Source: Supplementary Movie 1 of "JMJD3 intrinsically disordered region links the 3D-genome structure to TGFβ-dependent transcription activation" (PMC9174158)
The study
The authors ask how the histone demethylase JMJD3, a coactivator in TGFβ signalling, acts on chromatin and transcription. The main model is mouse neural stem cells; the protein's behaviour inside cells is mostly examined in the human line HEK293T.

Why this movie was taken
It is a fluorescence recovery after photobleaching (FRAP) test of JMJD3 nuclear puncta. Live HEK293T cells were transfected with a low dose (0.05 µg) of plasmid for JMJD3 tagged with mEGFP, whose fluorescence shows where the tagged protein is. Single view, confocal, 40x water objective, 488 nm excitation. Five images were taken before a strong laser pulse on a 6 × 6 pixel region over a chosen spot; imaging then continued. Methods give 1 s intervals and 140 nm pixels (field about 20 µm if unscaled); no clock or scale bar is visible in the frames supplied. The white circle probably marks the targeted spot, and blue-to-green is probably an intensity colour scale for mEGFP; neither is stated.

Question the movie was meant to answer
What happens to the mEGFP-JMJD3 signal in the targeted spot after bleaching, and over what time?

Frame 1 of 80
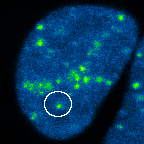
The JMJD3 in this living HEK293T nucleus is split between a dilute pool throughout the nucleoplasm and many concentrated puncta. JMJD3 is known to remove methyl groups from histone H3 lysine 27, relieving Polycomb-type repression, and to act as a coactivator at enhancers and promoters. The mEGFP tag reports where the introduced protein sits, not its enzymatic activity or the chromatin itself. The signal is essentially nuclear: the cytoplasm between this nucleus and its neighbour is almost dark. Some puncta are compact and lie near the nuclear edge, while others merge into irregular clusters across the interior. Both nuclei contain them, so they are not peculiar to one cell.

Such puncta could be liquid-like condensates, JMJD3 bound to clustered chromatin sites, or stable aggregates favoured by expression from a plasmid, even at low dose. One image cannot separate these. Bleaching permanently silences mEGFP without removing the protein, so any signal regained must come from unbleached molecules moving in, most probably from the surrounding nucleoplasm. Rapid return would mean exchange; a lasting hole would mean immobility.

The circled punctum, small, isolated and of moderate intensity, is still intact, consistent with the pre-bleach baseline.

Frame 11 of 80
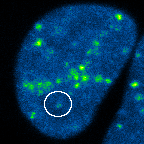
Unbleached JMJD3 is already entering the targeted punctum, so at least part of its protein exchanges with the nucleoplasm within seconds. The punctum held steady through the baseline, then by frame 6 its mEGFP signal had fallen to about the pre-bleach level of the dilute pool. It has climbed in nearly every image since, and about five seconds after the first bleached image it has regained roughly 40% of what it lost.

The pulse also reached the free pool: nucleoplasm about a micrometre away lost roughly a fifth of its signal and made up half of that loss in about 3 s. JMJD3 outside the punctum therefore moves faster than JMJD3 held within it. The signal returns as a focus at the same place, which suggests that the punctum's binding sites or condensed phase survived the pulse and are recapturing mobile protein.

The other puncta persist, so this was not focus loss or general dissolution. A wholly frozen aggregate now looks unlikely. Spontaneous recovery from a dark state could add a little; in live nuclei, bleached histone-GFP regained 6.5–16% this way [PMC4169462]. Liquid-like condensation and rapid on-off binding to chromatin both remain possible.

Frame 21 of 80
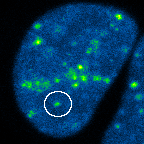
The targeted punctum keeps exchanging its bleached JMJD3 for fluorescent molecules. It passed half recovery about 7 to 9 s after the first bleached image, and by about 15 s it has regained roughly four fifths of its lost signal. The climb is slowing but has not stopped. Untargeted puncta show no matching rise, which argues against refocusing. A return this large exceeds what mEGFP dark-state recovery has been found to give with histone-GFP [PMC4169462], so most of it is arriving protein.

The nucleoplasm around the punctum filled in sooner, recovering half its shallower loss in about 3 s. The supply of free JMJD3 is therefore probably not the main limit on the punctum. More likely its protein is held back by repeated binding, to chromatin or to partners inside a condensate, and release of bleached molecules sets the pace.

The punctum shifts along with its neighbours by roughly 0.3 µm, so the nucleus is drifting with almost no in-plane turning while the puncta keep their arrangement. Whether a slow or immobile fraction remains needs later frames.

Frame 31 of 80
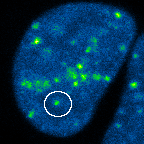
The targeted punctum is still gaining fluorescent JMJD3, though more slowly, as arrivals and losses come toward balance. It rises from about four fifths of its lost signal to about nine tenths by 25 s after the first bleached image. This gradual flattening is what a single exchange process with a half-time near 8 s would give. It needs no separate slow class of molecules, although a small, slowly released fraction could still be hidden in the remaining gap.

The other puncta largely keep their arrangement as the nucleus drifts and deforms slightly, so the scaffold holding them outlasts the residence of many JMJD3 molecules. One focus near the nuclear edge facing the neighbouring cell sharpens while a few others fade, probably through movement in depth, although local gain or loss of protein is possible. The closely spaced central puncta do not visibly fuse, which leaves liquid condensate and chromatin-bound cluster both open.

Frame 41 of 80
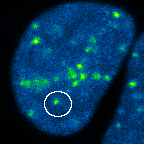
The targeted punctum levels off out to about 35 s after the first bleached image, at more than nine tenths of its starting excess over the nucleoplasm. It shows no clear gain or loss across this interval beyond flicker, so most of its JMJD3 has probably equilibrated with the nucleoplasm. A slower fraction could still be replaced too gradually to see here.

The punctum also stays about the same size, roughly 0.6 µm across if the stated scale applies, so the protein is turning over within a structure that is neither growing nor dissolving. The targeted area, about 0.8 µm wide, covered the whole focus. The recovery therefore reports exchange with the surrounding nucleoplasm and says little about mixing inside the punctum. In other systems, bleaching a whole structure could not tell phase separation from binding to clustered sites, whereas bleaching half could [PMC9758202].

The central puncta remain separate, and the diffuse clusters keep their places. A few faint interior foci weaken slightly, probably by slipping out of focus as the nucleus shifts and deforms a little.

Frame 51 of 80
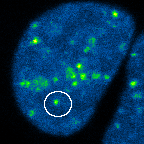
The targeted punctum has now regained its full pre-bleach excess over the nucleoplasm, about 45 s after the first bleached image. Its signal rises by about another tenth during this interval and ends at or slightly above its starting level. Several unbleached puncta fluctuate by as much, so this last step may be movement into focus as well as slow exchange. Either way, little of the JMJD3 in this punctum looks immobile.

The nucleoplasm shows no progressive dimming, so repeated imaging is costing little fluorophore and is not hiding a large slow return. One small bleached focus draws on a much larger reservoir of mobile protein.

The focus near the nuclear edge facing the neighbouring cell, which sharpened earlier, is now fainter and more diffuse. One focus in the neighbouring nucleus becomes clearer while another weakens. These mixed changes fit slight movement in depth better than a nucleus-wide loss of JMJD3, though local exchange could contribute.

The central puncta remain separate as the nucleus slowly deforms. Chromatin tethering probably restrains them, but a viscous condensate could also resist fusion over this time.

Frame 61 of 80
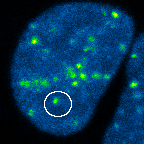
The targeted punctum is at a steady exchange level about 55 s after the first bleached image, with JMJD3 arrivals and losses roughly balanced at about its pre-bleach signal. Its peak brightens briefly and its outline lengthens slightly, but both changes are within flicker, so neither shows growth.

The punctum has shifted by roughly 0.2 µm if the stated scale applies, while the central puncta barely moved. The nucleus bulges slightly on the far side from its neighbour, and other puncta on that side shift outward too. Gentle nuclear deformation, probably carrying the chromatin along, explains this better than the punctum roaming freely, although some local motion is possible.

A compact focus at the far nuclear edge, bright at the start, has been losing signal and is now about half as strong, while an equally bright focus about 2 µm away keeps its JMJD3. The focus near the edge facing the neighbouring cell, which had faded, becomes more distinct again by frame 58. Such opposite changes favour movement in depth over a general JMJD3 loss, though local exchange could contribute. The central puncta still do not fuse.

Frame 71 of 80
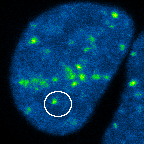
The targeted punctum still holds its exchanged JMJD3 at about its pre-bleach level 65 s after the first bleached image. Its peak brightens a little in some frames but falls back. A steady level this much longer than the half-time of about 8 s suggests that nearly all of its protein has turned over, although movement in depth could mask a small immobile part.

What changes is mainly the nucleus. The targeted punctum shifts by under 0.2 µm, while its neighbour near the nuclear edge moves outward by about 0.4 µm, if the stated scale applies, and dims. The fading focus farther along the same edge weakens further, to well under half its starting strength. Foci on the side facing the other cell shift slightly the opposite way along the nuclear axis. The puncta as a set have turned by no more than about 2° since the start, so local deformation or slight tilting in depth, probably carrying chromatin along, fits better than a turn in the image plane. The dimming could then be movement out of focus or some JMJD3 loss. The central puncta keep their spacing within about 0.2 µm and do not fuse.

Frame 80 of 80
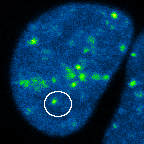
The targeted punctum ends the movie fully restocked with exchanged JMJD3, about 74 s after the first bleached image. Its signal over the nucleoplasm is within about a tenth of the pre-bleach value, as it has been for the last half minute. The movie answers its question with one gradual recovery: half by about 8 s, four fifths by 15 s, nine tenths by 25 s and essentially all by about 40 s. The punctum is therefore a lasting site whose JMJD3 molecules come and go, probably held by repeated binding, with no sizeable immobile fraction detected here.

Its neighbour near the nuclear edge keeps weakening into a diffuse patch, and the fading focus farther along that edge is now barely above the nucleoplasm, while a focus at the edge facing the other cell becomes more distinct. Such opposite changes within one nucleus fit slight tilting in depth, though local JMJD3 loss and gain remain possible. The central puncta stay separate to the end. Rapid exchange without visible fusion is compatible with either a condensate or clustered chromatin binding, so this test alone does not show that JMJD3 puncta are liquid.

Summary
JMJD3 in this HEK293T nucleus divides between a dilute nucleoplasmic pool and concentrated puncta, and the targeted punctum exchanges nearly all its protein with its surroundings. Its mEGFP signal was steady before bleaching and fell to about nucleoplasmic level by frame 6 (taken as 0 s, at the stated 1 s interval). It recovered halfway in about 8 s, four fifths by 15 s and nine tenths by 25 s, and was back at its pre-bleach level by about 40 s, where it stayed to 74 s.

The pulse also dimmed nucleoplasm about a micrometre away by a fifth, and half of that loss was made up in about 3 s. The slower return of the punctum suggests that repeated binding or retention in a condensed phase holds JMJD3 there. GFP can regain some fluorescence by itself, 6.5–16% for histone-GFP in live nuclei [PMC4169462], so most of this return must be unbleached JMJD3 entering, probably as bleached molecules leave. The punctum therefore outlasts the stay of many of its molecules. Meanwhile the nucleus drifted and deformed slightly, turning by no more than about 2° and largely carrying the puncta in their arrangement. JMJD3's enzymatic activity and chromatin effects were not visible.

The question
The movie answers the question clearly for both timing and extent in this one punctum. The single-exchange half-time is about 8 s (7 to 9 s from the scatter of this curve), and recovery is essentially complete. The nucleus did not dim progressively, so imaging bleaching hardly affects this. Drift in depth does limit it, because untargeted foci also brightened or faded, and a small immobile fraction could be missed. In the paper's second movie, said to show aggregation with reduced mobility, a much larger and brighter body regained only about a quarter of its lost signal over 145 frames. JMJD3 assemblies can thus be far less mobile than this one, though the size difference also slows recovery. One punctum cannot represent all, and bleaching a whole structure cannot distinguish a phase-separated body from binding to clustered sites [PMC9758202].

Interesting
First, JMJD3 forms both compact foci and broad, irregular clusters that persist throughout. They could be different chromatin neighbourhoods or assembly states. I am confident of the difference, unsure of its cause; bleaching both types and co-imaging H3K27me3, enhancer and nucleolar markers would test this.

Second, several compact foci lie at the nuclear edge in this optical plane, and one on the far side loses more than half its signal while an equally bright focus 2 µm away does not. The fading is clear; movement out of the plane is the likeliest cause, but local JMJD3 release is possible. The periphery is often repressive in other cells, so JMJD3 may meet Polycomb-marked or lamina-associated chromatin there, or sit near nuclear pores. That meaning is speculative; three-dimensional imaging with lamin and pore markers, using endogenously tagged JMJD3, would help.

Third, central foci roughly 1.5 µm apart (if the stated scale applies) keep their spacing to within about 0.25 µm and do not fuse. Chromatin tethering is plausible, but they may simply never touch. I am moderately confident of the stability and unsure of the mechanism; longer tracking alongside labelled chromatin loci, with mutants lacking chromatin-binding or disordered regions, would test it.

